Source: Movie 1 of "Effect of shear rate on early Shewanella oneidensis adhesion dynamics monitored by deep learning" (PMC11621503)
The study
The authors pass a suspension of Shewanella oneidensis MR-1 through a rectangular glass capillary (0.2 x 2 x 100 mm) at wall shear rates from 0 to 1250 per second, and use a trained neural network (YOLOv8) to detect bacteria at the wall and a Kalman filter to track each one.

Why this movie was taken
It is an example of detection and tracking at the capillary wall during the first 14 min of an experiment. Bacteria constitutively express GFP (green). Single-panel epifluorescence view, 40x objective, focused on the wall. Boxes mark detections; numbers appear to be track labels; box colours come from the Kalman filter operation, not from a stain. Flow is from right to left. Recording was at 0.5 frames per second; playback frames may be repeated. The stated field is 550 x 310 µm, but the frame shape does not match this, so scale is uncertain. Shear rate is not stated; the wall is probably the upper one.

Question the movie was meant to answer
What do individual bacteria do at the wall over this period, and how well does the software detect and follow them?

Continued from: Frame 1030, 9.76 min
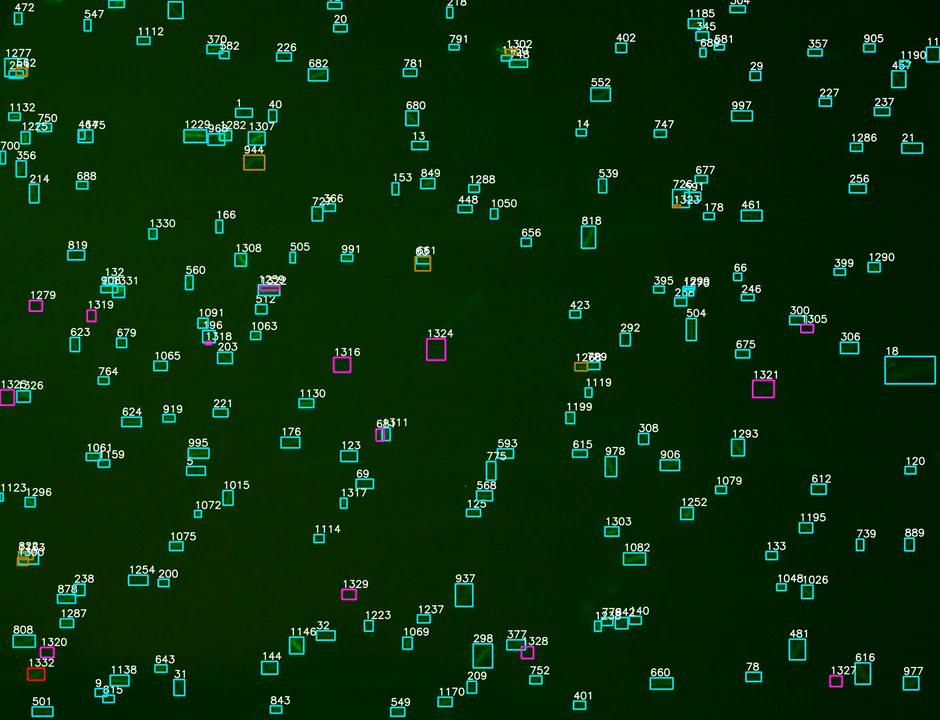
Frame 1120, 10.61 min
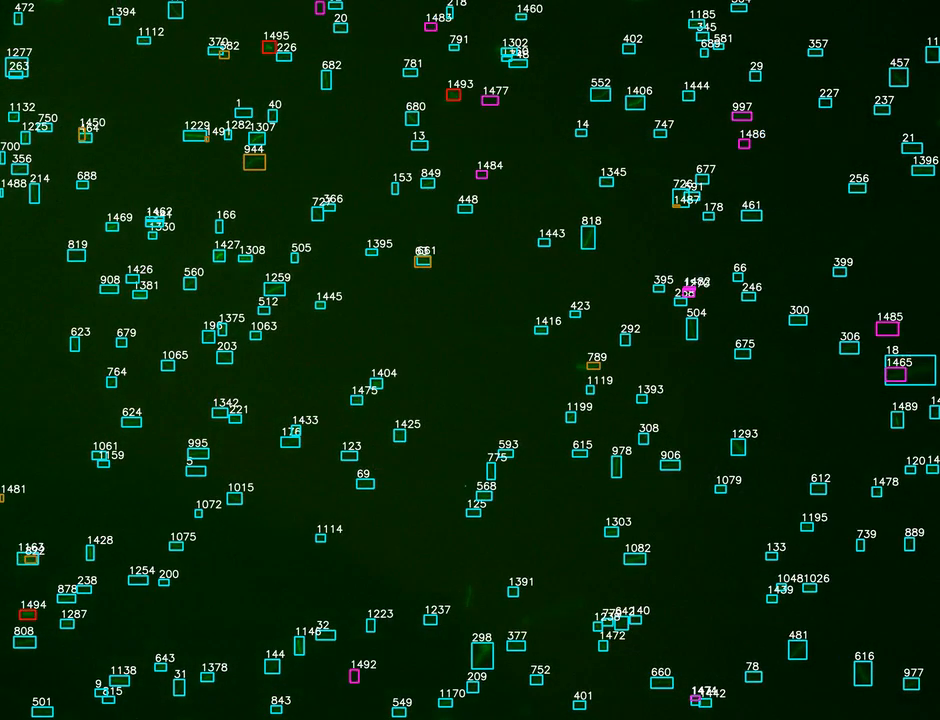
Capture still exceeds loss at the wall by a modest margin: about 160 new labels leave roughly a dozen more established tracks, about 167 in all. Cells 1381, 1406, 1425 and the steep 1428 arrive and stay, while 1252 goes by 10.33 min and 1296 by 10.47. Cell 1130, which I had counted as a durable capture, is gone by 10.19 after at least 80 s, so its bonds probably failed. By contrast, 937 loses its box by 10.47 but a faint steep rod remains at its site, so that cell is probably still attached and simply undetected.

Rotation stays reversible. Cell 1015 turns back along the flow by 9.90 min, then tilts again. Cell 682 swings across the flow between 10.04 and 10.19 with its end on the stated upstream side nearly fixed, probably pivoting on a polar contact; 1308 turns along the flow, while 1259 becomes more oblique. Cell 18 stays nearly aligned with the flow.

Label 221's apparent move is probably a swap with 1342, which takes its exact former place.

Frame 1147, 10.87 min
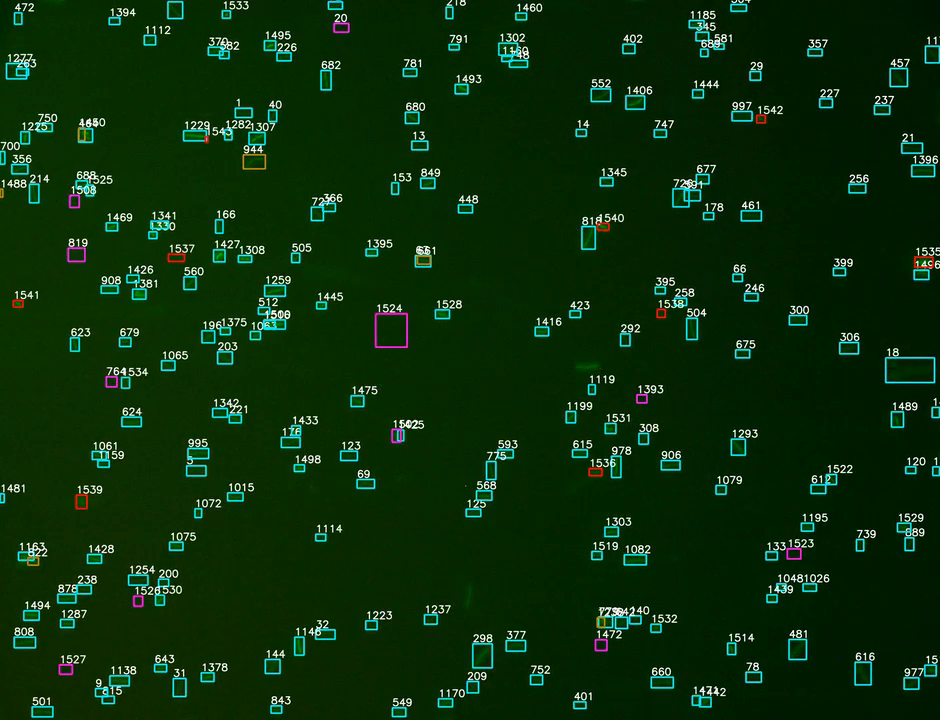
Capture and loss at the wall are nearly even over these 16 s. About 50 new labels leave only a few more established tracks, about 170. Newcomers 1494, 1496 and 1498 are retained, whereas 1528 and 1531 are too recent to call attached. Tracks 1132, 1391, 1404, 1443 and 1478 end, so some contacts are probably still failing.

Missed detection again hides some retained cells. The steep rod formerly marked 937 is briefly reboxed as 1505, then unboxed while still visible, supporting continued attachment. The fuzzy cell at 789 likewise remains after its box disappears.

Cell 1428 turns from across the flow to along it, its end on the stated downstream side nearly fixed while the other end swings the opposite way. Drag in the stated direction would sweep that free end back, so motility, changing contacts or a reversed flow may be responsible. Cells 1112 and 1444 also shift toward the stated upstream side, by up to about a body length. Track 764 may do the same as 1534, though a new arrival is possible. Cell 1015 realigns with the flow; cell 18 stays nearly aligned.

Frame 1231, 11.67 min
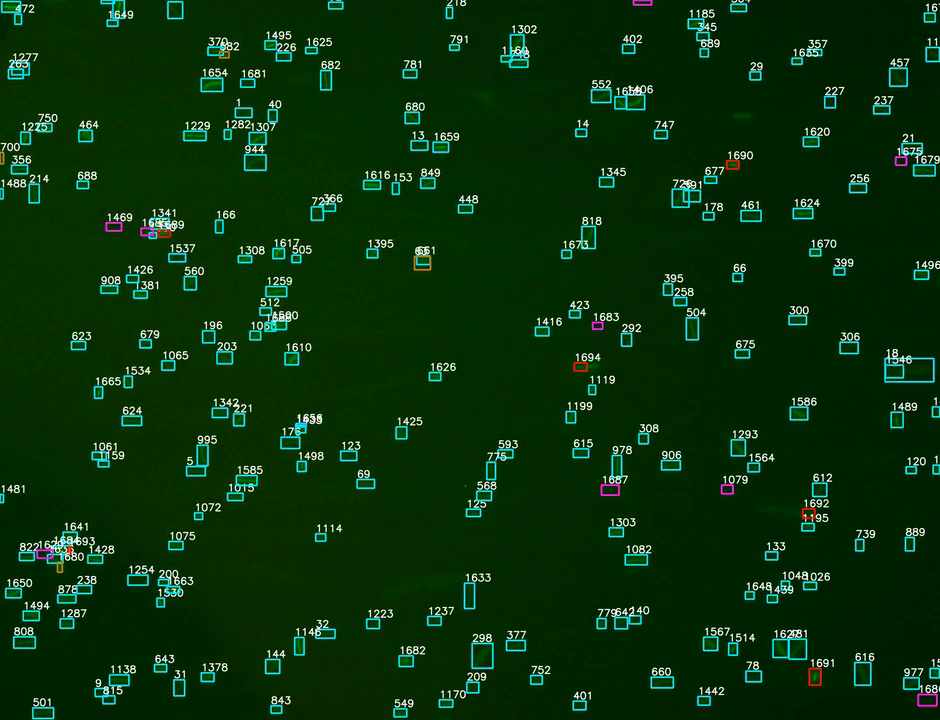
The wall gains roughly another ten established tracks over these 48 s, to about 180, while about 150 new labels appear. Newcomers 1585, 1586 and 1610 arrive by 11.27 min and stay. Track 20, held since about 0.75 min, ends by 11.00 min with no clear successor. Tracks 1112 and 1444, which had just shifted, end by about 11.3 min, and 1427 by 11.40 min.

Cell 679, retained for about five minutes, now advances in steps toward the stated upstream side after 11.14 min, covering more than a body length. As with 762, this fits repeated pulling, swimming or drag-driven slipping better than one pivot. Cell 623 turns back along the flow at 11.27-11.40 min, while 995 swings across it with its end on the stated upstream side nearly fixed.

The former 937 is reboxed in place, finally as 1633, strengthening the case for continued attachment; 997 persists unboxed. At 822, overlapping rods separate at about 11.35 min, leaving 822 and bodies boxed 1629 and 1636 just to the stated upstream side. This is too fast for division, so neighbouring cells probably came apart or new ones were caught. Cell 18 stays nearly aligned with the flow.

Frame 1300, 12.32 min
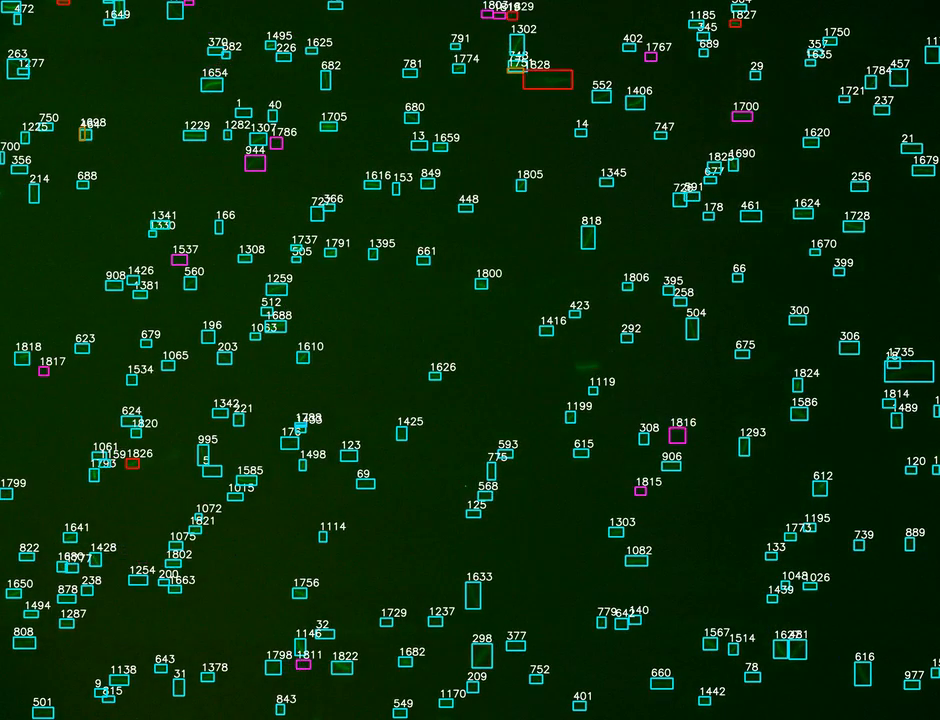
The wall gains a few more established tracks, to about 186, while about 135 new labels appear. Newcomers 1705 and 1728 arrive by 11.88 min, and 1756 by 12.10; all stay. Track 1700 takes the place of 1638 after one missed detection, so it is a held cell relabelled. Cell 978, held for more than three minutes, is lost by about 11.8 min, with a blurred glow just beyond it on the stated upstream side, and 1496 goes by 12.10, so bonds probably still fail after apparent capture.

Retained cells keep shifting to that same side. Cells 5 and 1610 do so by up to about a body length. Tracks 227 and 1223 end as 1721 and 1729 appear a similar distance on, probably the same cells advancing by pilus pulling, swimming or drag-driven slipping. Cell 1293 turns more steeply across the flow, and 1428 tilts away from it again.

The long cell 18 persists; new small box 1735 falls on the short neighbour at one end of it. The faint streak at 1694, reboxed as 1797, lies where the fuzzy cell 789 was, so it is probably that same loosely held cell. The boxes around 822 thin out, so no clump is growing there.

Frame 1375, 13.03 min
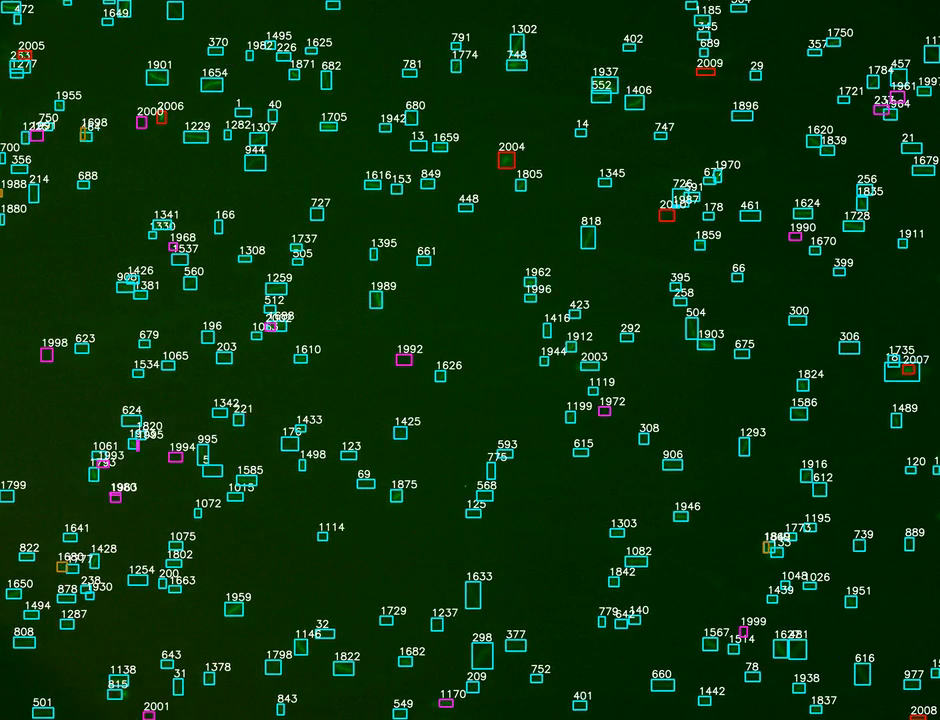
Capture again exceeds loss at the wall: about 180 new labels in 43 s leave roughly a dozen more established tracks, close to 200. Newcomers 1842 and 1859, then 1875, and 1903 and 1912 by 12.80 min, appear on open glass or beside held cells and stay. Track 1800 is lost by 12.44 min and 1806 by 12.80. Cell 1756, which I had counted as retained, goes by 12.80, and 366 by 12.56 after nearly eight minutes, so old and young contacts both probably fail, barring missed detection.

The faint streak at 1694's former site is boxed as 1843, missed, then reboxed as 1908 and 2003 in place, strengthening the case for one held cell. A bright blurred body, first 1828, pauses unboxed beside 552 for about 15 s, then moves on toward the stated upstream side and is probably marked as 1937 at 12.80 min. Such a stop between two moves suggests a loosely held cell caught and released again.

Cell 1416 turns across the flow by 12.56 min with little displacement, probably pivoting; 1534 and 1824 shift slightly to the same side as the blurred cell. Extra boxes around the end of long cell 18 mark a short neighbour or duplicates, not division.

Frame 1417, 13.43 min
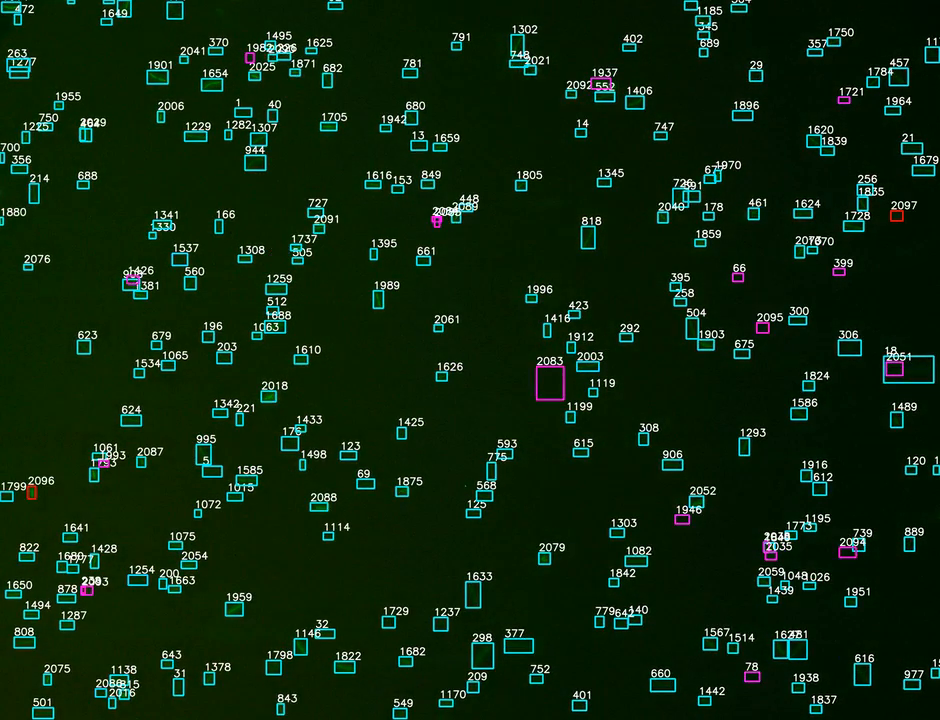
The wall gains only a few established tracks in 24 s, to about 205, as about 90 new labels appear. Cell 2018 arrives by 13.10 min and 2061 by 13.23; both stay, while 2088 is too recent to call attached. Track 1944 ends by 13.17 min and 1911 by 13.36, so detachment probably continues, although missed detections contribute. Large box 2083 holds no distinct cell, and 2053, 2063 and 2067 vanish quickly, probably marking passing cells.

Cell 679 resumes its advance toward the stated upstream side, covering up to about a body length by 13.2 min before stopping. Having also moved in steps around 11.14 min, it fits intermittent pulling or swimming, or slipping under drag if the flow is reversed. Track 1802 is replaced by 2054 just beyond it on the same side, whose box is first compact and then elongated along the flow, suggesting a cell flipping about one end. Cell 461 blurs, then becomes oblique, perhaps partly lifted.

The long cell 18 keeps its label, while the small box beside its end passes from 1735 to 2051, so the relabelling concerns a neighbour or duplicate.

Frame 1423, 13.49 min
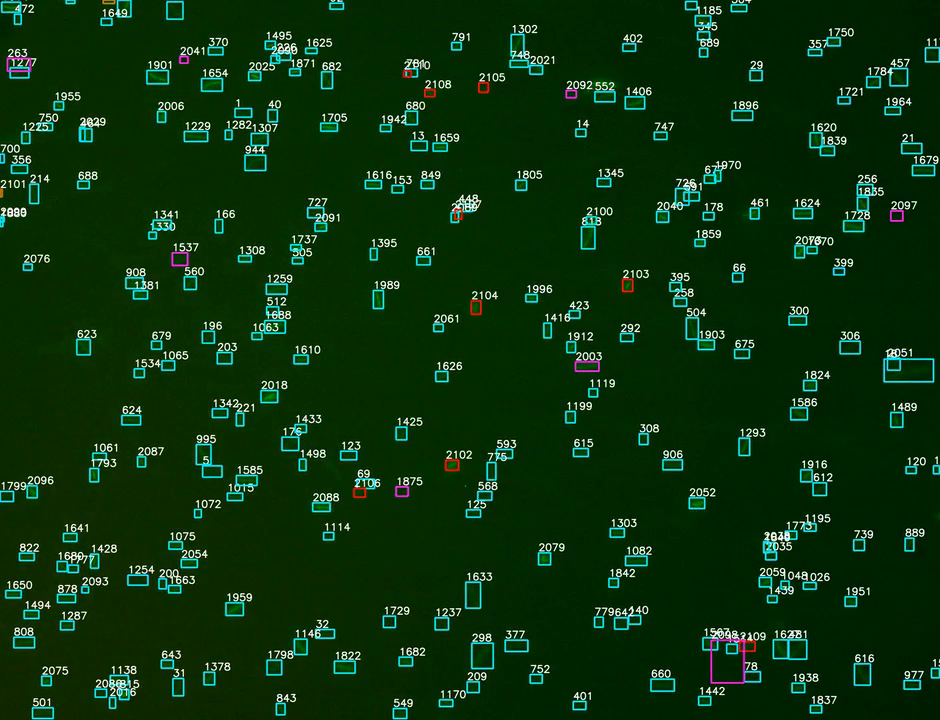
A small burst of near-wall traffic reaches the glass, but about 4 s is too short to show extra adhesion. Cell 2096 stays in place and gains an established track, whereas 2097 loses its detection. Almost together in the newest sample, 2102 to 2105 and 2108 appear on open glass. The haze also brightens, and blurred glows come and go, including one near 552, so more suspended cells may be passing just off the wall. Brighter illumination or a slight focus change could also reveal more cells, and none of these newcomers has yet shown retention. Large box 2098 holds no distinct cell.

Held cells barely move. Cells 66, 78, 399 and 1721 are redetected in place after missed detections, so the new gaps at 1875 and 2003 need not mean detachment. Box 2100 at one end of long cell 818 is probably a duplicate. Cell 18 lies nearly along the flow and keeps its label; box 2051 marks only a small spot beside its end.

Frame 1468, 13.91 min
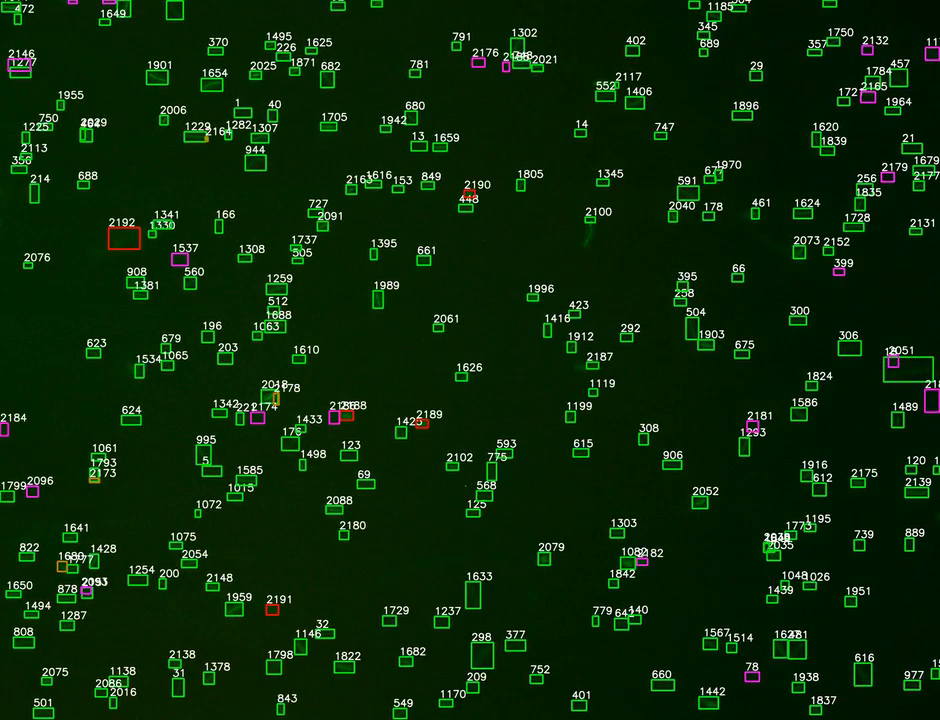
The newest burst at the wall proves mostly transient. Of the five marked newcomers, only 2102 clearly stays; 2103 is lost by 13.77 min, and 2104, 2105 and 2108 leave no lasting track. Passing cells or brief reversible contacts therefore explain that burst better than faster adhesion. Newcomers 2131 and 2139, by contrast, are held from 13.63 min. Capture and loss are about even over this half minute: 1859 goes by 13.63 min, and 1875 leaves its site empty, so it probably did detach.

Retained cells still shift toward the stated upstream side. Cells 623 and 679 do so between about 13.5 and 13.7 min; 1626 moves about a body length after 13.85, and 1114 probably does the same as 2180. Pilus pulling, swimming or pivoting remain candidates, as does drag if the flow in this view is reversed.

Long cell 818 loses its box, but a faint, curved body remains below 2100, so this is missed detection, perhaps of a flexing or partly lifted filament. The streak at 2003's site is unboxed, then 2136, then probably 2187, supporting one loosely held cell.

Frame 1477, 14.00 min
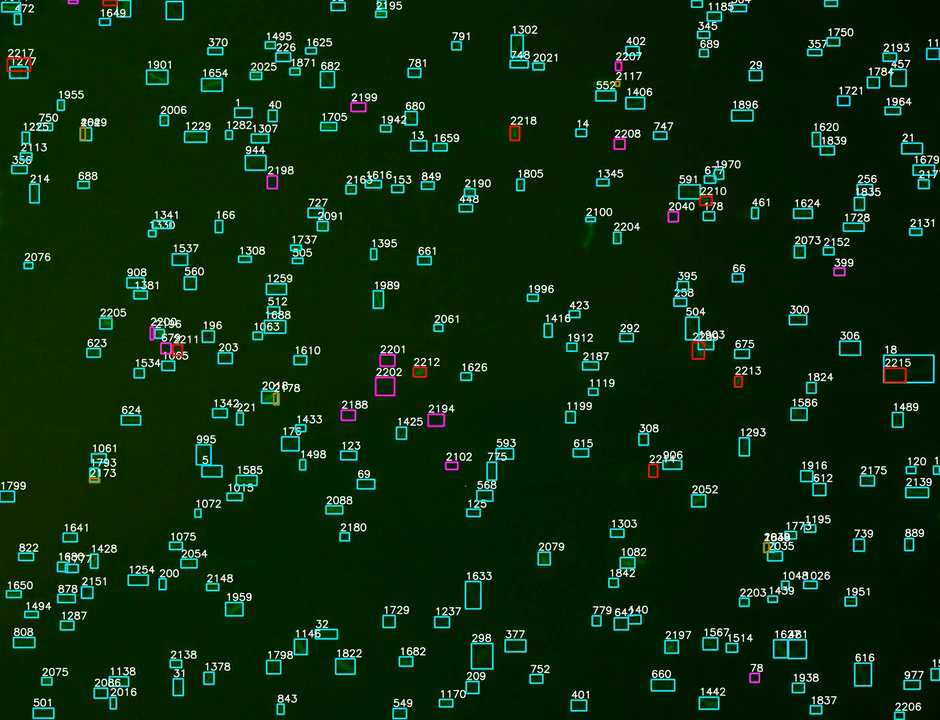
Contact at the wall stays frequent, but most of it is unproven as adhesion. About 25 new labels appear in 5 s. Cells 2190, 2193, 2196 and 2197 are redetected in place, so they are at least briefly held. Contacts 2188, 2194, 2198 and 2199 lose detection almost at once, and 2201 and 2202 last one sample, as expected of passing or barely caught cells. Labels 2210 to 2218 are too recent to judge.

Track 2096, earlier established, is dropped by 13.96 min. Cell 2102, which I said clearly stays, now loses detection, so its retention is uncertain. Cells 66 and 1721 vanish for one sample and return in place, showing how easily held cells are missed.

Cell 679's box empties as 2211 appears just beyond it, possibly another step toward the stated upstream side. The curved body below 2100 remains, again supporting missed detection of long cell 818. Cell 18 keeps its label and lies nearly along the flow, and 2215 inside its box is probably a duplicate, not division.

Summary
*Shewanella oneidensis* cells reach the capillary wall from flowing suspension, and each contact is either swept on or held. The glass goes from two marked cells at 0.00 min to about 20 established tracks at 1.22, 40 at 2.99, 80 at 4.75 and 100 at 6.06. It keeps filling without a plateau, through about 130 at 7.77 and 155 at 9.76 to just over 200 at 14.00. Newcomers scatter across open glass too quickly for division to account for them, so the flow supplies them. Net gain slows by about a third after 8 min.

Attachment is not a fixed state. Some cells, such as 1, 5, 13 and 14, persist almost throughout, while others go after minutes in place. Many held cells turn, and some shift along the wall, nearly all the same way. Known pili, flagellum and BpfA could contribute to capture and movement, but constitutive GFP shows only where cells are, not which molecules hold them.

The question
The movie answers this partly. Individual cells clearly arrive, pass, stay, pivot, shift and are lost (0.48, 1.22, 4.75, 9.76 min). It cannot separate reversible from irreversible adhesion, or show the effect of shear, which is unstated here.

The software follows many isolated, steady cells well: cells 1 and 18 keep their labels to 14.00 min. It is weaker with dim, moving, crowded or blurred cells. Over 2,200 labels greatly exceed the adherent cells. Empty boxes appear at 0.48 min, one fuzzy held cell takes at least ten labels from 640 (by 6.69 min) to 2187 (14.00), and 818 is visible but unboxed at 14.00. Without manual counts, detection accuracy cannot be measured.

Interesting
1. One-way shifts. Of about 300 tracks lasting around a minute or more, some 95 shift toward the stated upstream side and only about six the other way, while 13, 40 and 125 hold position, arguing against stage drift. Loose, blurred cells near the wall and several just-released cells move that way too. Pilus pulling or swimming could drive this; so could plain drag, if the flow in this view runs opposite to the stated direction. I am sure of the movement, unsure of the cause. Filming tracer beads would settle direction, and *pilT*, pilin and flagellar mutants would test motility.

2. Filling slows on mostly open glass. Long-held cells such as 4 and 20 disappear, and track endings become commoner as the population grows, as a steady chance of release per cell would predict. Relabelling inflates this, and falling supply or limited suitable sites could also slow the gain. Moderate confidence. Switching to cell-free medium would isolate detachment, and *bpfA* mutants would test bond strength.

3. End-anchored pivoting. Cells 682 and 1428, and long cell 18, turn with one end nearly fixed; cell 18 goes from about 45 degrees to under 10 degrees from the flow axis between 6.5 and 9.3 min. This suggests uneven adhesion along the body. Quite sure of the rotation, less of the anchor. Labelled pili, flagella and BpfA, imaged by TIRF, could locate it.

